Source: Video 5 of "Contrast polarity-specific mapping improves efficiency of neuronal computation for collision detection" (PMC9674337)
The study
The authors examine how inputs signalling light increases (ON) and decreases (OFF) are arranged on the dendrites of one identified neuron, the lobula giant movement detector (LGMD), in adult Schistocerca americana, using calcium imaging, electrophysiology, modelling and escape behaviour.

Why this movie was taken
It is an example response to a small black dot moving across the visual field. One LGMD in the exposed right optic lobe was filled with the calcium dye Oregon Green BAPTA-1 and filmed with a wide-field CCD camera while the right eye viewed a screen. No drug treatment is mentioned for this movie. Grey level shows dF/F, the fluorescence change relative to the baseline before the stimulus; brighter means more calcium. Single panel; the inset at upper left shows the stimulus. Dendritic field C is at top right, in focus; dendritic field A is out of focus, including the bottom centre. 5 Hz, real speed; image 630 × 470 µm; scale bar 100 µm. No clock is printed.

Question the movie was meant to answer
Where and when does calcium change in each dendritic field as the dot moves?

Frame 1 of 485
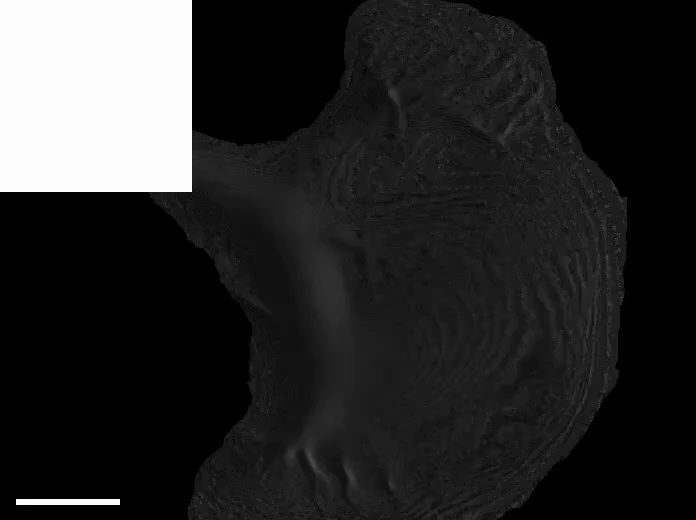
The LGMD is a single large neuron in the lobula that collects input from across one eye and, in locusts, drives its postsynaptic partner DCMD spike for spike, feeding circuits for jump and flight escape. Earlier work showed that columnar cholinergic afferents map the eye's facets retinotopically onto field A, the large fan, while the other two fields, including C, were classically linked to non-retinotopic inhibition (PMC5947989). In field A, calcium is reported to enter only through the nicotinic receptors of these afferents (PMC5997271), so Oregon Green BAPTA-1 there reports local synaptic excitation. Low-threshold calcium channels are thought to sit at the spike initiation zone and on part of the neurite leading to it (PMC5947989), where calcium would instead report depolarization and spiking. Inhibition alone would be largely invisible to the dye. A moving black dot darkens each facet as it arrives and brightens it as it leaves, so it can engage both OFF and ON inputs.

The neuron is now near rest: the inset shows a blank bright screen, and dF/F is low across both fields with no localized dendritic hotspot. The thick curved process near the base of the arbor, the main neurite that the fields join, is only faintly raised, perhaps from a small fluctuation in baseline calcium. The thin light-dark edges along branches more likely reflect slight tissue movement than calcium entry.

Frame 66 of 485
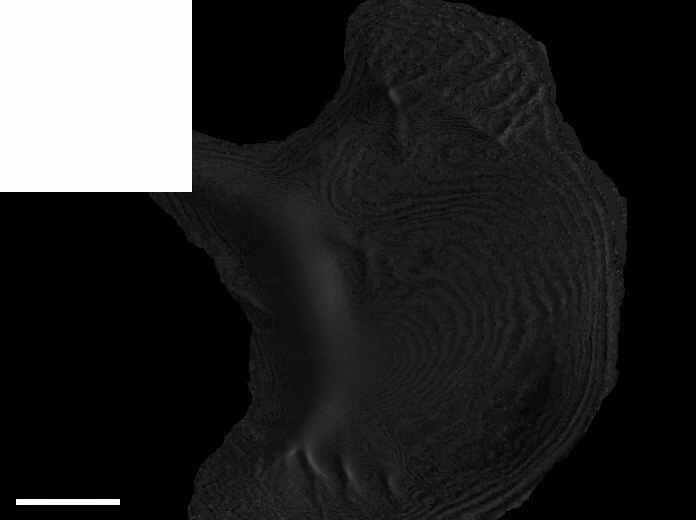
The LGMD stays at rest: the screen is still blank, and neither field A nor field C develops a localized calcium rise. That fits inputs driven by changes in light. In related work, the afferents to this neuron respond transiently to local luminance change, so a steady bright screen should give them little to signal. Any spontaneous transmitter release or occasional spikes are too weak or too brief to stand out here.

The thick process near the base stays faintly raised throughout, so my earlier suggestion of a brief calcium fluctuation looks less likely; a small, slow baseline offset, perhaps from tissue movement, fits better. A distal patch of field A dims slightly and gradually, with no dot on screen. Bleaching, slow movement or a small baseline calcium drop could each explain it, so it should not be read as inhibition. This quiet period sets the reference against which a dot-evoked rise can be judged.

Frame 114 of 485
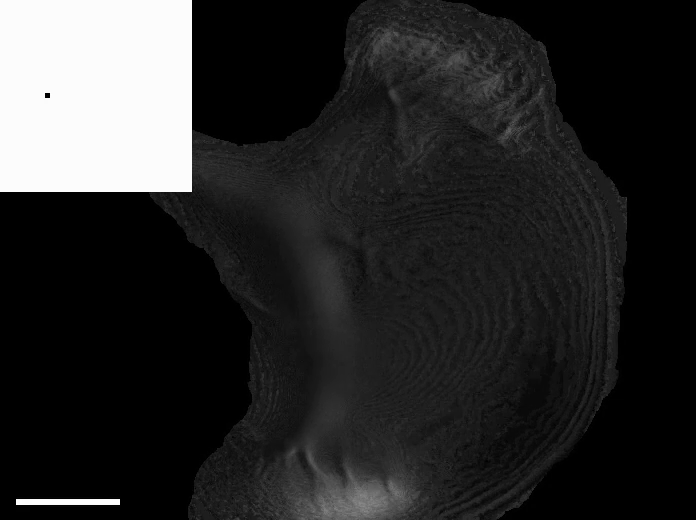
The LGMD now responds to the dot in two separate places, while most of its field A fan stays quiet. The dot appears about 0.2 s after the last view, and within a further 0.2 s a patch of out-of-focus field A near the lower branches begins to rise, then strengthens over the next second. Because the rise is restricted and the thick basal process barely changes, local synaptic drive is more likely than calcium entry from spikes spreading through the arbor. Cholinergic OFF afferents from the darkened facets probably supply it.

Field C rises some 0.2-0.4 s later, first along its outer part and then as a broad band across the field. Inhibition alone would not readily raise calcium, so field C probably also receives excitation, plausibly from ON inputs driven as the dot's trailing edge re-brightens facets. A companion recording from the same neuron supports this: a white dot on the same path raises field C sooner, while its field A response is weaker and later. OFF excitation or voltage-gated entry remains possible. The field A patch is already creeping round the base of the fan, although blur hides which dendrites carry it.

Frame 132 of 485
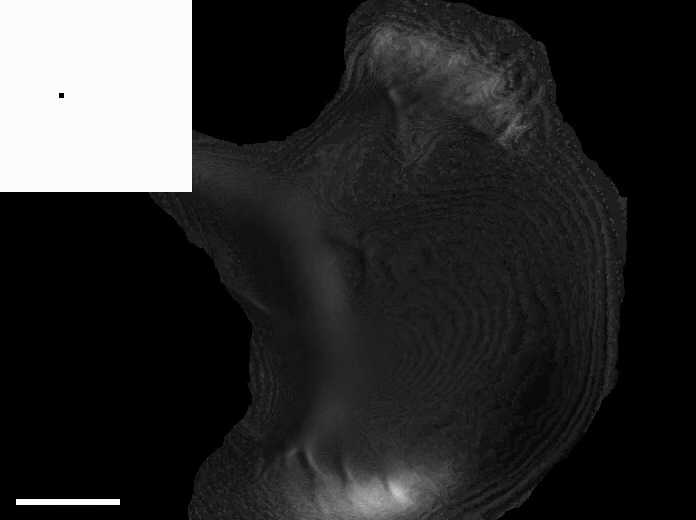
The LGMD's field A excitation now travels with the dot. As the dot advances steadily over about 0.6 s, the patch strengthens and its front shifts almost 40 µm across neighbouring branches toward the main fan, where one branch becomes especially bright. This fits retinotopic OFF afferents being recruited in turn as new facets darken. Blur lets me see movement across the arbor, but not along individual dendrites. Branches behind the front stay raised, probably because calcium clearance outlasts the synaptic drive, although ON input from re-brightened facets could add to it.

Field C intensifies as a broad band, mostly along its inner side, while its outer margin stays dim. It shows no compact travelling peak, so its inputs may be mapped more coarsely or converge more widely. The main neurite beyond the fields rises only a little, and most of field A hardly changes, which still favours local synaptic entry over arbor-wide spiking.

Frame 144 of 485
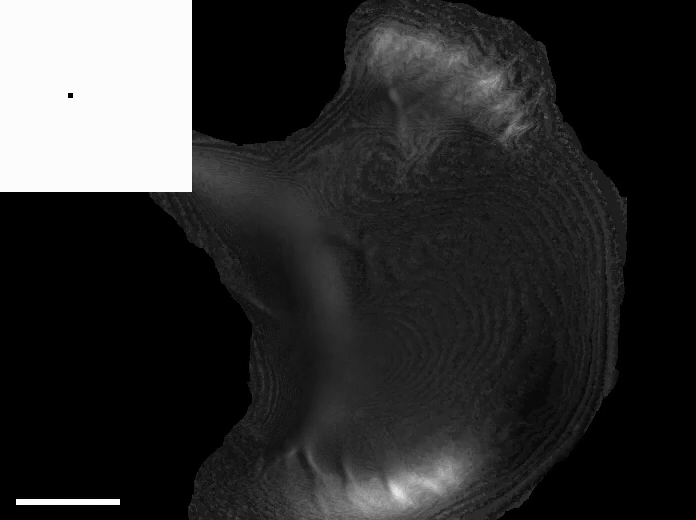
The LGMD keeps handing its field A excitation from branch to branch, while field C and the main neurite take a sudden, shared step up. Over 0.4 s field A's leading edge moves about 35-40 µm further into the fan, lighting dendrites beside the branch that was brightest before. That branch gains further, those well behind hold steady, and the fan ahead of the dot remains dark, which strengthens the case for retinotopic OFF recruitment with a slowly decaying calcium trail.

Over the same two camera images field C's rise grows by about two thirds along nearly its whole band, although the dot moves only a short way. The main neurite nearest the inset, which had risen only slightly, nearly triples its excess calcium. The stretch of neurite between the two brightens less, so scattered light from field C does not explain it. This neurite probably leads to the spike initiation zone, where low-threshold calcium channels are thought to lie (PMC5947989), so a burst of spikes or a strong depolarization is a likely cause. Field C may share that voltage-gated entry or be pooling more excitation. The older field A branches show no matching step, so calcium there remains local.

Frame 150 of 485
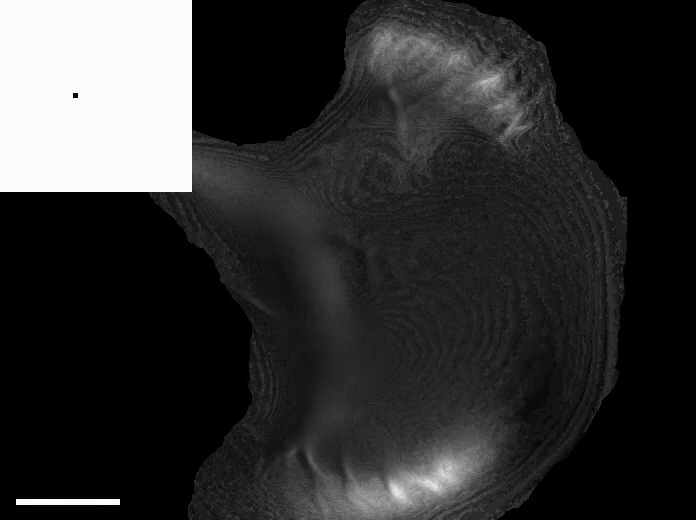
The LGMD passes its field A excitation on to further branches as the dot takes another short step over 0.2 s. The active front moves roughly 25 µm into the fan, and the branch at its leading side brightens by about half, while the earlier peak stays high. The fan beyond the front remains dark. This again fits newly darkened facets recruiting neighbouring OFF afferents, with calcium lingering behind. Some spread of the glow is out-of-focus light, so the edge of the active zone cannot be read as the edge of synaptic input.

Field C goes on climbing with field A, gaining a little under a fifth along its whole band, with fine dendrites toward the far end rising at least as much as those nearer the stem. The main neurite, by contrast, almost stops rising after its sudden step. Whatever depolarized it has therefore levelled off, while field C is probably still receiving excitation of its own. The neurite stays clearly raised, so calcium is no longer confined to the two dendritic fields, but the thick base of the fan and its interior change little.

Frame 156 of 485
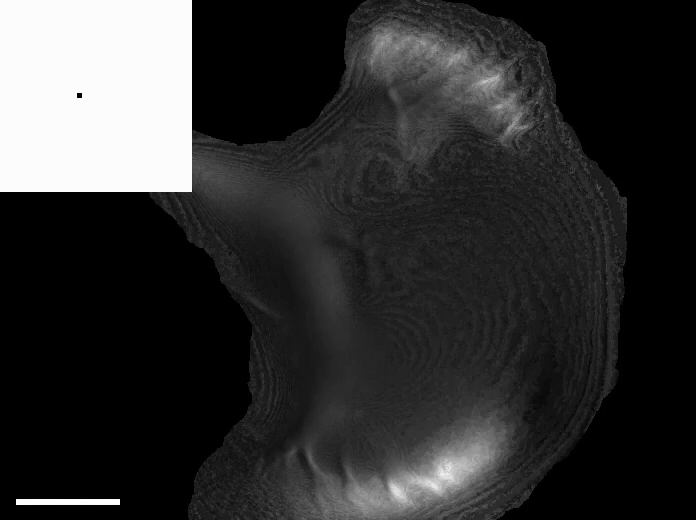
The LGMD now has its fastest calcium gain at the leading side of the active field A patch. As the dot advances another small step over 0.2 s, dendrites just ahead of the previous bright core gain the most, and the glow reaches about 18 µm further into the fan. The branch that led earlier holds or dims slightly. That asymmetry, gain in front and little or none behind, is what sequential recruitment of retinotopic OFF afferents would produce. A general rise in excitability should have lifted the whole patch. The new glow is diffuse, probably because those dendrites lie deeper or out of focus.

Field C still climbs along its whole band, by roughly a tenth, more slowly than in the previous steps. The main neurite nearest the inset edges up with it. Field C is therefore approaching a plateau while field A's active site still moves, and the shared slowing suggests that field C and the neurite follow the same drive or depolarization.

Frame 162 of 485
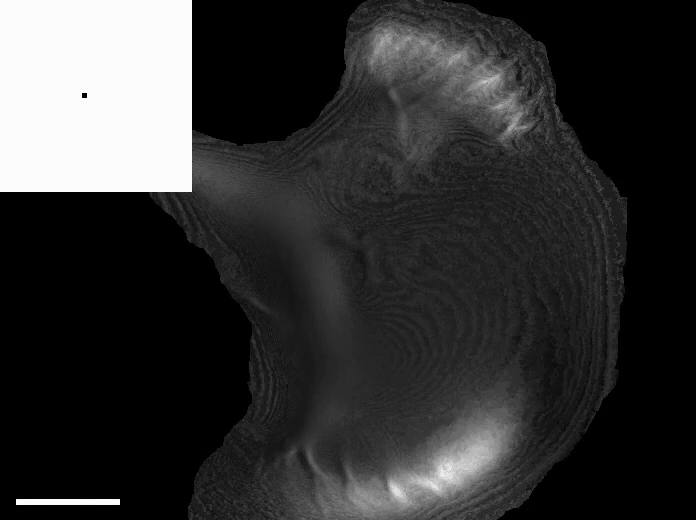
The LGMD extends its field A excitation into the next dendrites as the dot takes another equal step over 0.2 s. Diffuse branches just ahead of the bright core gain most, and the faint front moves roughly 20 µm, now curving up into the side of the fan. Similar dot steps keep giving similar advances, as expected if neighbouring columns of OFF afferents are recruited in order across a smooth retinotopic map. The core stays bright although the dot has moved on, so the elongated patch probably combines fresh input in front with slowly clearing calcium behind. Light from out-of-focus dendrites blurs the boundary between them.

Field C gains another tenth or so across its band, and the main neurite nearest the inset rises by about the same fraction. Neither has yet levelled off. Their matching time courses suggest a link, either field C's excitation depolarizing the neurite it joins or spikes adding calcium in both, while most of the fan stays dark.

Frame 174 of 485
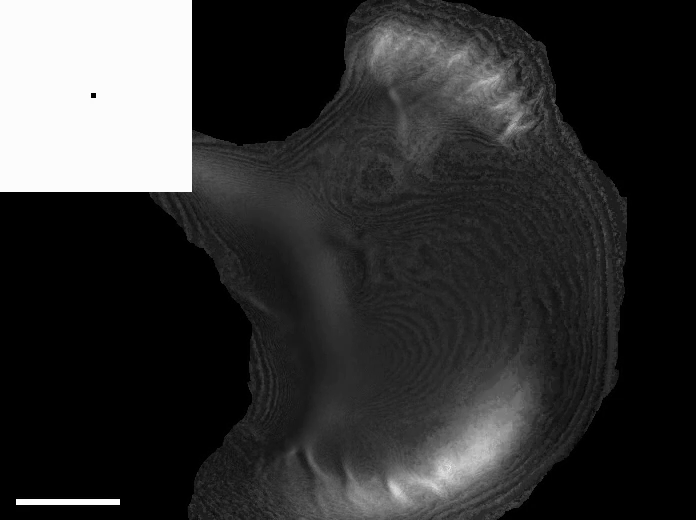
The LGMD's field A excitation moves further up the side of the fan while its older core begins to fade. As the dot covers two more equal steps over 0.4 s and reaches the middle of the screen, diffuse dendrites ahead gain calcium and the front climbs roughly 25-30 µm. The bright branches recruited earlier dim a little, so calcium there is now being cleared faster than it enters, as expected once the dot has left their facets. This supports a slowly decaying trail over strong, sustained ON input behind the dot. The new front is broader and less intense than the earlier peak, probably because those dendrites are out of focus, although adapting or depressing afferents could contribute.

Field C stops climbing and holds its broad band, with no compact site tracking the dot. The main neurite nearest the inset levels off with it, still well above rest. Both are therefore at their plateau while field A's active site moves on, so they follow a drive that is not tied to the dot's exact position.

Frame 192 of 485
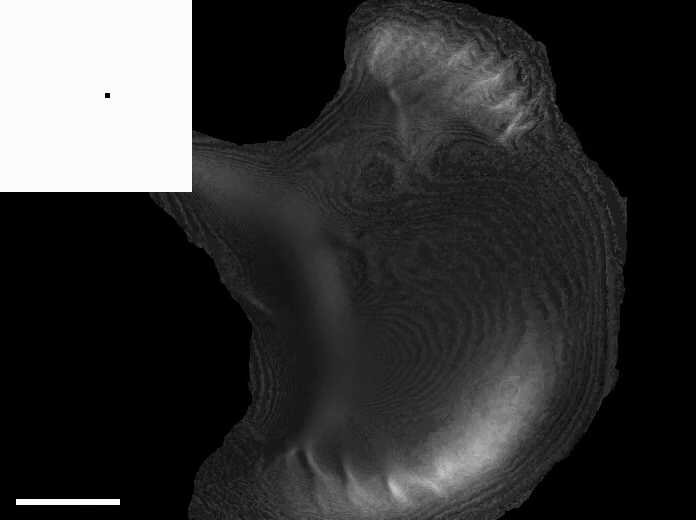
The LGMD keeps shifting its field A excitation up the side of the fan, but the peak is now weaker and more spread out. Over 0.6 s the dot takes three more equal steps past the middle of the screen, and the faint front climbs roughly 40 µm. Dendrites just behind the front gain calcium while the old core, including the branches lit first, keeps dimming. That again fits ordered OFF recruitment followed by clearance. Out-of-focus dendrites could explain the lower peak, but synaptic depression in the afferents or lateral inhibition between them might contribute.

Field C now clearly declines, with its band and brightest fine dendrites dimming together, most on the stem side, although the dot is still moving steadily. Its drive has probably adapted, been inhibited, or fallen off as the dot leaves a more effective region of the visual field. The processes at field C's base and the main neurite nearest the inset fall with it. That shared rise and fall makes movement an unlikely source, and suggests that depolarization near the output end of the neuron eases with field C's drive and not with field A's.

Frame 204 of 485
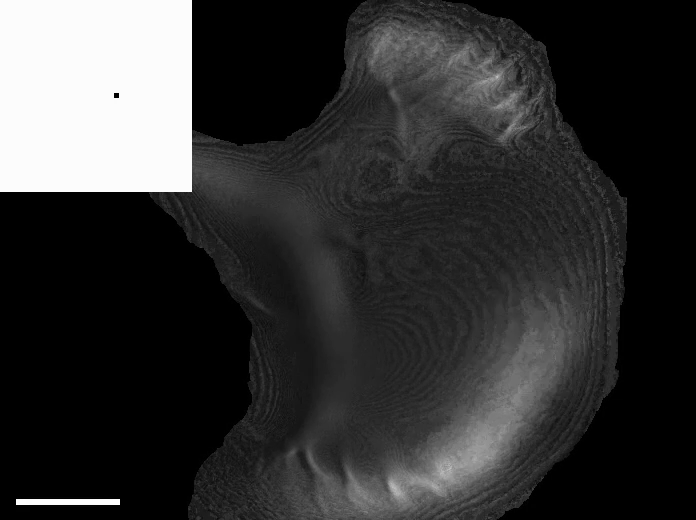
The LGMD carries its field A excitation further up the side of the fan, if anything faster than before. While the dot takes two equal steps over 0.4 s, the faint front climbs roughly 45-50 µm, and dendrites there gain calcium as the older core and first-lit branches keep dimming. A front that moves at about 100 µm/s alongside a steadily moving dot fits columns of OFF afferents firing in order. Calcium simply diffusing from the old core could not cover that distance in the time, and would have to pass between branches through the fan's base, which stays dim. The brightest dendrites still lie behind the front, so the peak probably marks slow calcium clearance and sharper focus rather than the strongest current input.

Field C declines only slightly more. Its stem-side part softens, while fine dendrites toward the far end remain distinct, so its drive is waning unevenly or calcium is clearing at different rates. The main neurite nearest the inset stays raised and eases just as slightly.

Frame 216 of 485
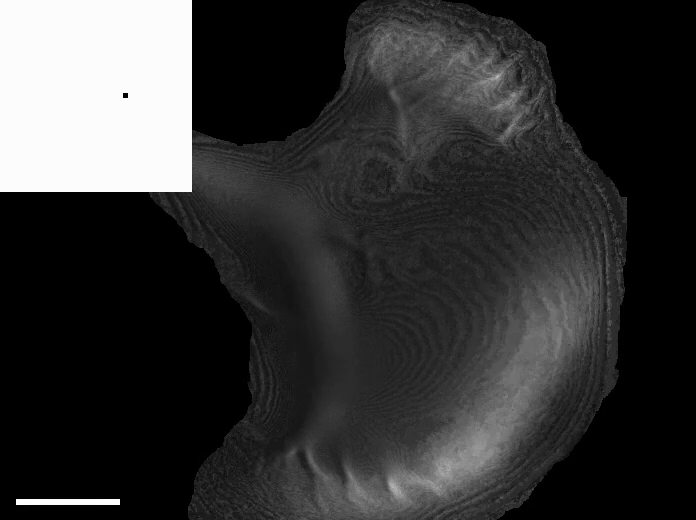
The LGMD continues to recruit field A dendrites up the side of the fan, at close to the pace already seen. As the dot takes two more equal steps over 0.4 s, the faint front climbs about 35-40 µm and dendrites there gain calcium, while the older core dims further. The active band hugs the fan's outer side and the interior is only faintly raised, so calcium probably enters mainly in outer branches, near the retinotopic synapses, with little spreading toward the base.

Branches lit about 3-4 s ago are fading but remain clearly raised. Dye unbinding is too fast to explain that. Slow calcium extrusion, helped by the dye's own buffering, is more likely, although lingering transmitter release or ON input cannot be excluded. In related recordings of looming responses, field A fluorescence also outlasted the stimulus, by up to about 1 s (PMC5997271).

Field C eases slightly again, its fine far-end dendrites still the most distinct, so its drive keeps waning while field A's site moves on. The main neurite nearest the inset eases with it.

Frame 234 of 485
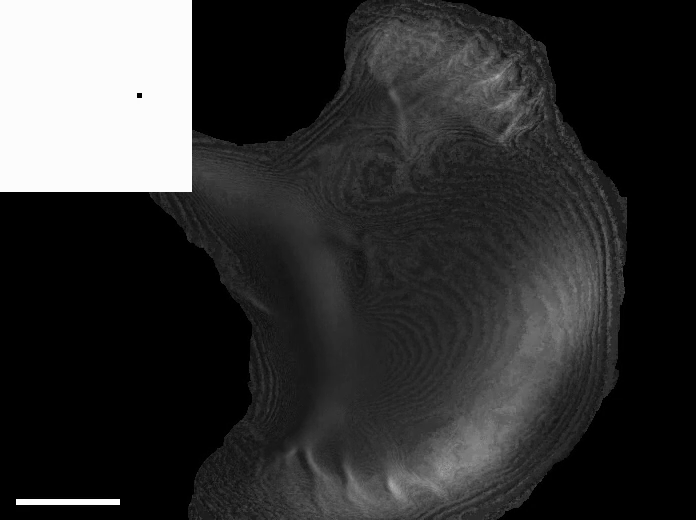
The LGMD still recruits field A dendrites up the side of the fan, but new calcium entry is now weaker and the advance slower. While the dot takes three equal steps over 0.6 s, the faint front climbs only about 20-25 µm, mostly early in the interval, less than half its previous pace, and dendrites just ahead gain modestly. Each step may now map onto a shorter stretch of dendrite, or successive OFF afferents may be depressed or laterally inhibited; deeper, defocused branches could also hide part of the front.

Behind it, the older core and first-lit branches keep dimming, so clearance outpaces entry along most of the trail and the band becomes more even. With so little fresh rise, most of the remaining signal probably reflects earlier input.

Field C fades further, though its fine far-end dendrites remain distinct. The main neurite nearest the inset now falls with it by nearly a fifth, so the depolarization or spiking it reported is subsiding while field A still has some fresh input.

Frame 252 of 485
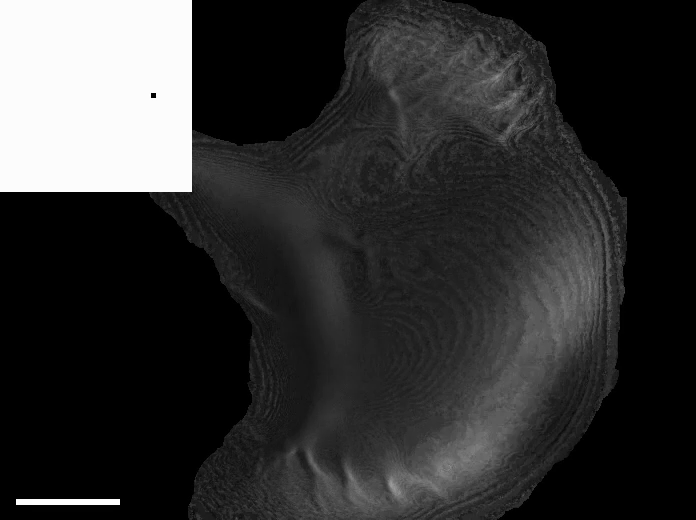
The LGMD's field A response is now mostly decaying although the dot is still moving. Over 0.6 s the dot takes three more equal steps toward the screen's edge. Only dendrites at the far end of the active band, on the outermost side of the fan, still gain a little calcium, and those just behind them have passed their peak. The front advances perhaps 10-15 µm and is hard to place. Meanwhile the older core keeps fading, so the trail evens out into a weak band.

This supports the slowing I noted last time and makes blur alone a less complete explanation. The OFF afferents are probably delivering less drive per step. Depression and lateral inhibition remain candidates, and on a flat screen a dot nearing the edge also subtends a smaller angle and crosses facets more slowly, if the display was not corrected for this.

Field C also dims, now including its fine far-end dendrites. The main neurite nearest the inset falls with it, so there is no sign of late calcium entry across the arbor.

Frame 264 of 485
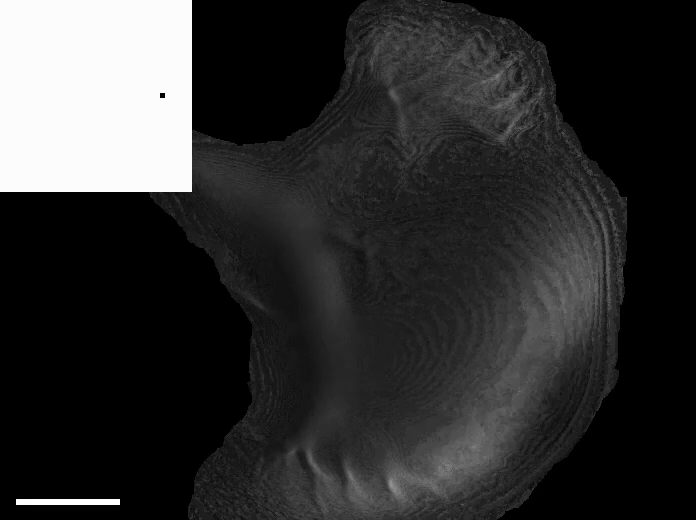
The LGMD's field A is now mainly clearing calcium, with little sign of new entry even where the dot-driven front last stood. The dot takes two more equal steps over 0.4 s toward the screen's edge, yet dendrites at the far end of the active band hold or dim slightly. The front has stopped, and the older trail keeps fading gradually.

This weakens depression as my explanation for the falling drive: newly darkened facets should engage largely fresh afferents, so a synapse tired by its own earlier activity would not readily weaken the next one. Lateral inhibition spreading ahead of the dot, reduced stimulus strength near the edge, or input landing on dendrites too deep to resolve fits better, though this movie cannot separate them. The front may also have reached the last visible dendrites that map this path.

Field C dims further, its fine dendrites still raised. The main neurite nearest the inset declines as well, so calcium is decaying in both fields and in the neurite without any new arbor-wide entry.

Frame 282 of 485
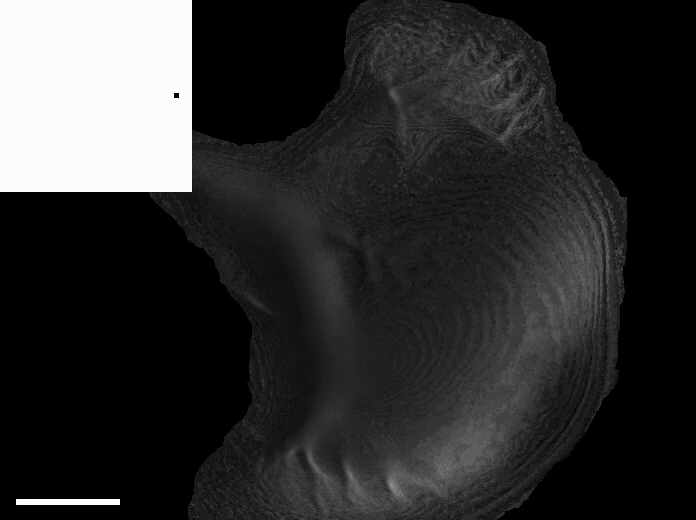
The LGMD's field A goes on clearing calcium although the dot is still moving, now three equal steps nearer the screen's edge over 0.6 s. The exception is the far end of the active band: the dendrites recruited last hold their signal while those just behind them lose about a fifth. Weak OFF input is probably still arriving there, enough to balance calcium removal but not to light branches beyond.

The first-lit branches near the base fade by only about a tenth in this interval, nearly 7 s after the dot first drove them. The strongest remaining signal therefore lies far behind the dot. Decay over several seconds is compatible with slow extrusion and dye buffering. The crispest edges at the base were present before the dot and may owe part of their brightness to a small tissue shift.

Field C loses about another quarter, leaving its far-end dendrites still modestly raised. The main neurite nearest the inset falls faster still, so there is no sign of late arbor-wide calcium entry.

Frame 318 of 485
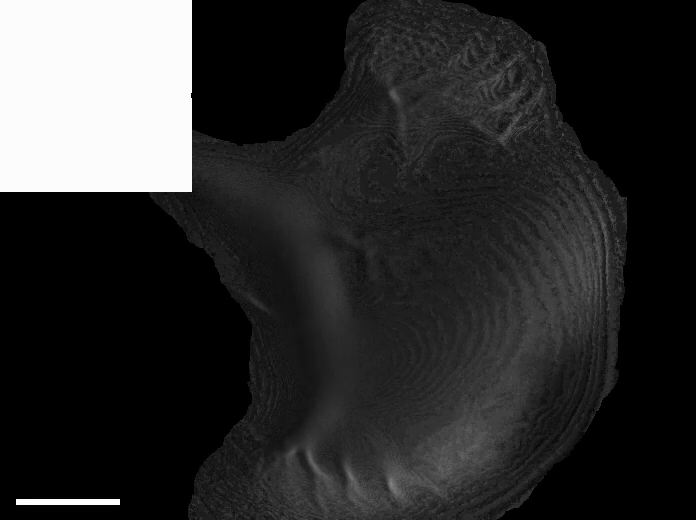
The LGMD's visual drive ends here, and field A keeps losing calcium without a clear off-response. The dot touches the screen's edge about 0.6 s into this 1.2 s interval, leaving only a sliver in the inset by its end. Its disappearance should re-brighten the last facets, yet no new branches light up. The decline pauses for about 0.4 s as the dot exits, but it does so across the whole arbor, quiet fan interior included, so a shared baseline drift or movement is more likely than a local ON response. The dendrites recruited last hold nearly all their signal until the dot exits, then dim. Weak OFF input had probably been balancing their clearance until then.

The older diffuse trail fades gradually, as expected if calcium is being cleared. The brightest of the first-lit branches fades at a similar rate, so it carries real residual calcium, while the crisp edges beside it at the base barely change and fit a small tissue shift better. Field C fades by about a quarter, and the main neurite nearest the inset is nearly back to rest.

